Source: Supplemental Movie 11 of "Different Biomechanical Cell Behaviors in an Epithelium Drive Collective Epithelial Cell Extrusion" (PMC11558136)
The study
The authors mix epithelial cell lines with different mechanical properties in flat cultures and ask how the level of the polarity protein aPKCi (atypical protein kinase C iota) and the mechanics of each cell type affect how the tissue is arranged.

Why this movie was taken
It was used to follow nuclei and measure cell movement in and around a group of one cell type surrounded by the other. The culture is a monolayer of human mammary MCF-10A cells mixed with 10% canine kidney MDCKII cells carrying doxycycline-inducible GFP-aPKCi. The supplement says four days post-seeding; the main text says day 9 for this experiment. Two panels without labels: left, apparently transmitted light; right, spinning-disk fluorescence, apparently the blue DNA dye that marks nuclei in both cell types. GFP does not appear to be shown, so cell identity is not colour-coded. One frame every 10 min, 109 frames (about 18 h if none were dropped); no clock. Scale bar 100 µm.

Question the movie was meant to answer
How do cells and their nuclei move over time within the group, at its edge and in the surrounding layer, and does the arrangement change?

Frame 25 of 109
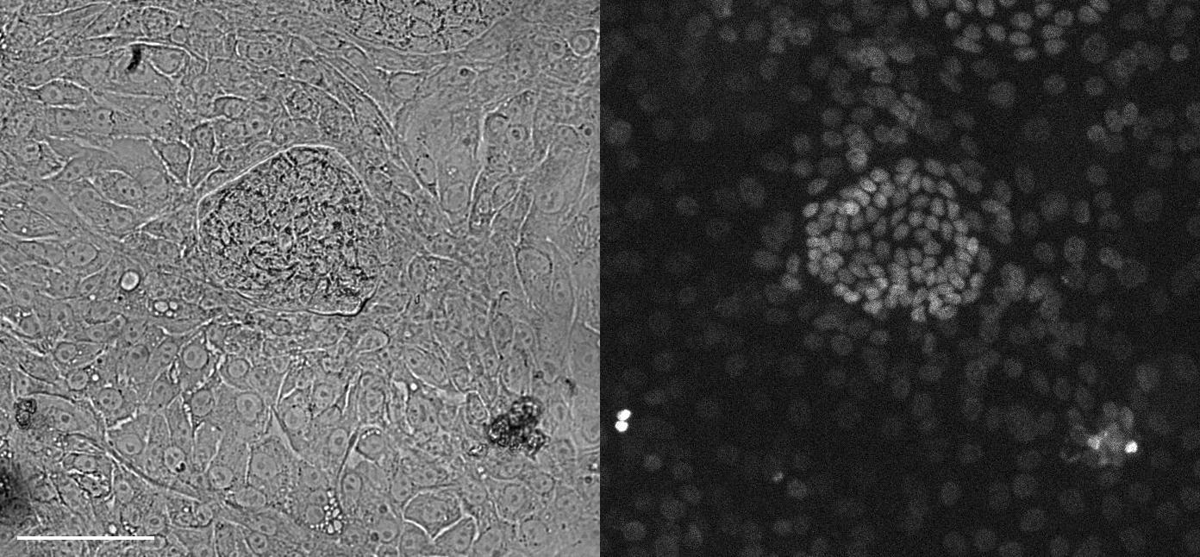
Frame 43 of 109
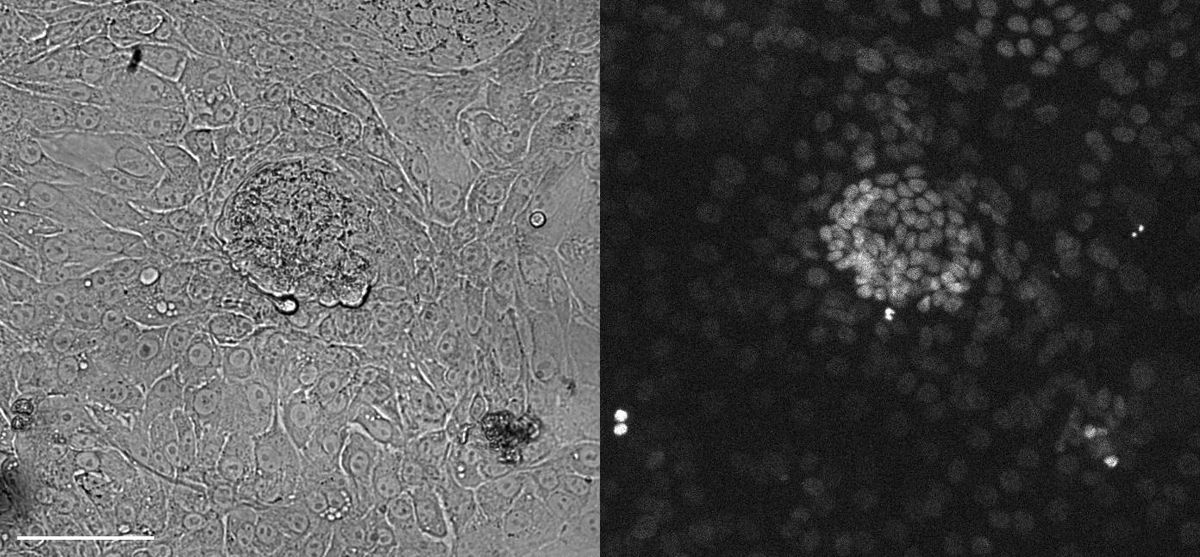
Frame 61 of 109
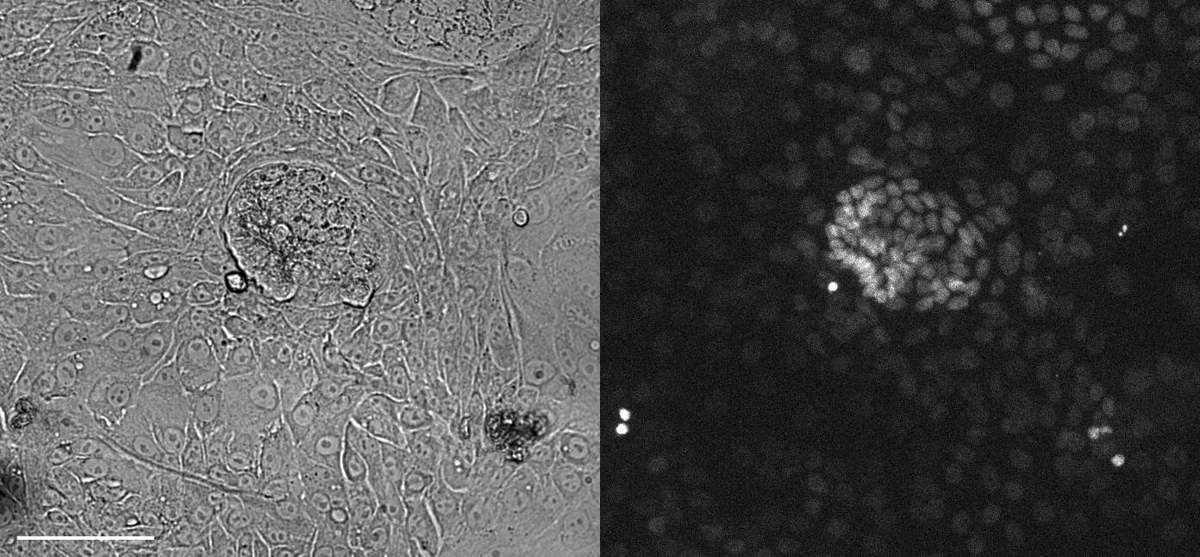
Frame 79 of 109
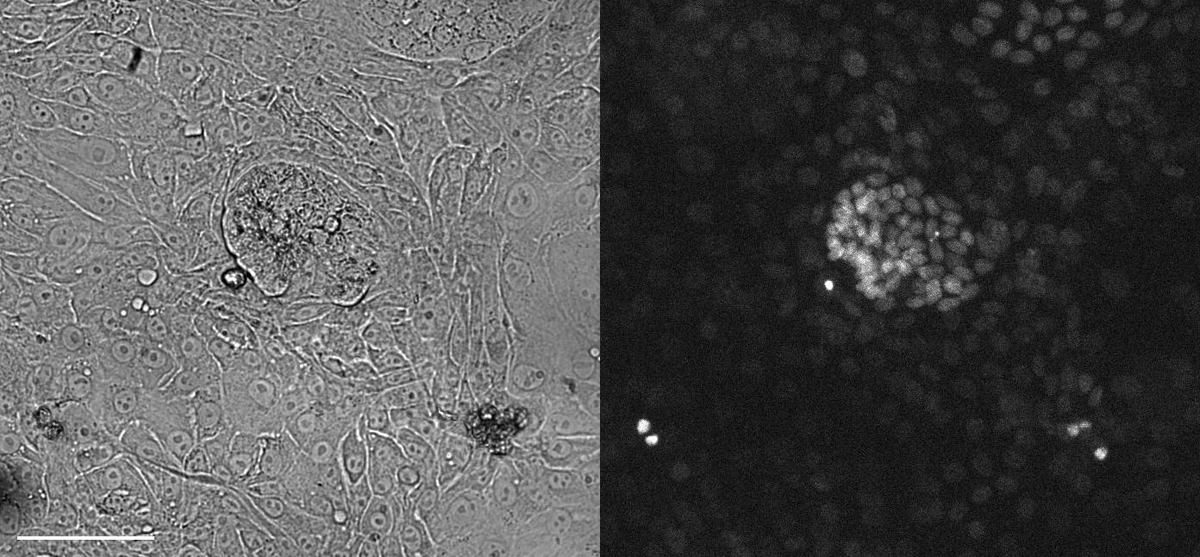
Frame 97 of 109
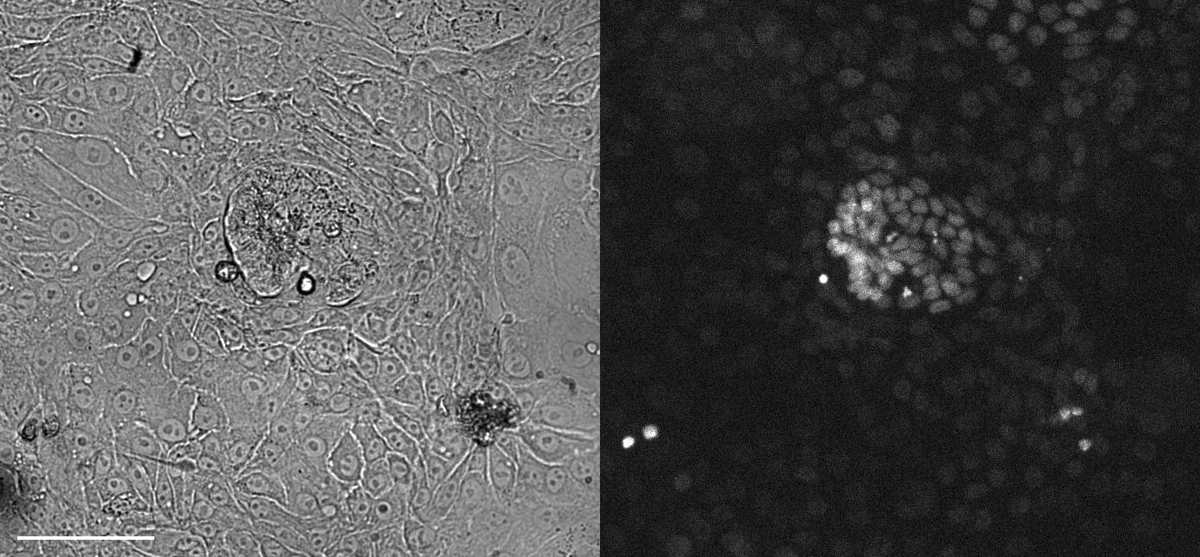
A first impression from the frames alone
Compaction is lopsided and leaves a lasting band of overlapping nuclei. The frames show one side drawing in far more, with nuclei overlapping and a DNA signal nearly twice that of the other side, while debris-side nuclei stay separate. A uniform line tension around the rim should round and shrink the island evenly. Uneven substrate grip, local contractility, pushing by neighbours or local buckling are needed (inference). The band persists for hours after shrinkage stalls, so it looks like a stable fold or stack and not a passing squeeze.

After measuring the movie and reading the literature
Cell island crowds unevenly, first right then left
In one filmed island of presumed kidney cells, the tissue crowded first at lower right, then the left piled up and stayed piled up for about 10 hours while nuclei at lower right spaced out again, although the lower-right edge itself did not move back.

What cannot be said comes first. The idea of a stable fold made by uneven grip or contractility needs depth imaging, traction or adhesion data, and myosin and junction markers over time. This movie has none of these, so cause and mechanism are untested.

What is seen, in 1 island: cells presumed to be MDCKII-aPKCi (GFP is not shown) shrink from 17,291 to 8,824 µm², mostly before frame 43. A crowded band of nuclei forms at the left and lower left and lasts about 10 hours. Tracked tissue ends at 0.43 of its area at lower left and 0.67 at lower right.

The first reader's account needs three corrections. The rim asymmetry is modest: 23 against 19 µm lower left and lower right, 34 against 20 µm left and right. The sequence is different: at frame 25 the debris side was the more compressed (0.53 against 0.78), and the left overtook it only later. The twofold DNA difference was already 1.5-fold at frame 1, vanished by frame 25, and returned.

Several results go against a strong reading. The lower-right rim never moved back out (66, 62, 62 µm), so its re-expansion is internal. Hull areas from the same tracks give weaker strain (0.68 and 0.82), and upper left, 0.53 by affine fit, is 0.86 by hull. Peak spacing barely separates the sides at the end. Peak brightness also rose and fell at lower right, so height or focus may contribute. Uneven illumination does not explain the band: background is dimmer there.

A one-sided rim change is seen in 2 of 2 islands that can be judged. In Movie 8 the right rim moves in about 70 µm and thickens while the left hardly moves, though island translation or drift may contribute. The change of flank could be followed in only 1 island.

My best guess is local loss of grip in a contractile island, with the freed rim retracting and thickening. Transmitted-light edges fit, and one later fixed cluster is 3D, but crowding without a fold is about as likely as a fold.

The paper reports detachment and spheroids, and uses this movie only to 400 min for shear. It calls the size stable for 0-300 min; my trace falls 28% by 240 min. Figs 1, 4, S1 and S2 were not viewed. One-sided detachment of contractile MDCK sheets is known (PMC6398478). Only the change of flank might be new, and it rests on one island.

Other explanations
1. Crowding or tall, pseudostratified cells without a fold (about 40%). For: intensity x area roughly kept. Against: scalloped edge, overlap; one optical plane cannot decide.
2. Focus tilt or height contributing to brightness (about 25% as a contributor, 8% as sole cause). For: 1.5-fold LL/LR difference at frame 1; peak brightness rose and fell at LR. Against sole cause: the transmitted-light rim moves and tracked area shrinks. Uneven illumination is unlikely: background has the opposite sign.
3. One-sided pushing by neighbours (about 15%, may coexist). For: the paper reports confinement by aligned MCF-10A. Forces under this island unmeasured.
4. Trigger by a dying or shed cell at the notch, about frame 40 (about 7%). Against: LL was already at 0.62 by frame 31.
5. Uniform rim tension with uneven grip: not excluded. Only uniform tension plus uniform grip is disfavoured.
6. Flow-tracking error making the LR re-expansion (about 25%). For: stationary LR rim. Against: hulls and peak spacing move the same way.

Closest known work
Nearest opened: PMC6398478 (passages). Contractile MDCK monolayers in alginate tubes detach, often much more on one side, especially outside a bend. Same: contraction-driven one-sided detachment of MDCK sheets. Differs: imposed curvature, no neighbouring cell type.
PMC4149355 (passages opened): MDCK sheets fold from the periphery and move inward to form a lumen. Differs: needs a collagen sandwich, not glass; ROCK inhibition did not slow it.
PMC11558136 (source, opened): collective detachment of the same kind of islands.
PMC6018151 (search abstract only): contraction from the boundary and buckling in actomyosin sheets.
Left as possibly new: only the change of the most crowded side with partial re-spacing, 1 of 1 island. Searches were limited.

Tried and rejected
Otsu masks merged bright neighbours in frames 1-25, so rims were hand-traced at four frames. Cumulative phase correlation drift was not seen in the fixed specks and was not applied in the main movie. Peak counts miss merged nuclei, so they cannot count cells in the band. Optical flow may under-follow: the affine quadrant ratios (mean about 0.61) shrink less than the traced area (0.51), and hulls less still. My first wording, 'the flank spreads out again', was narrowed because the LR rim stays still.

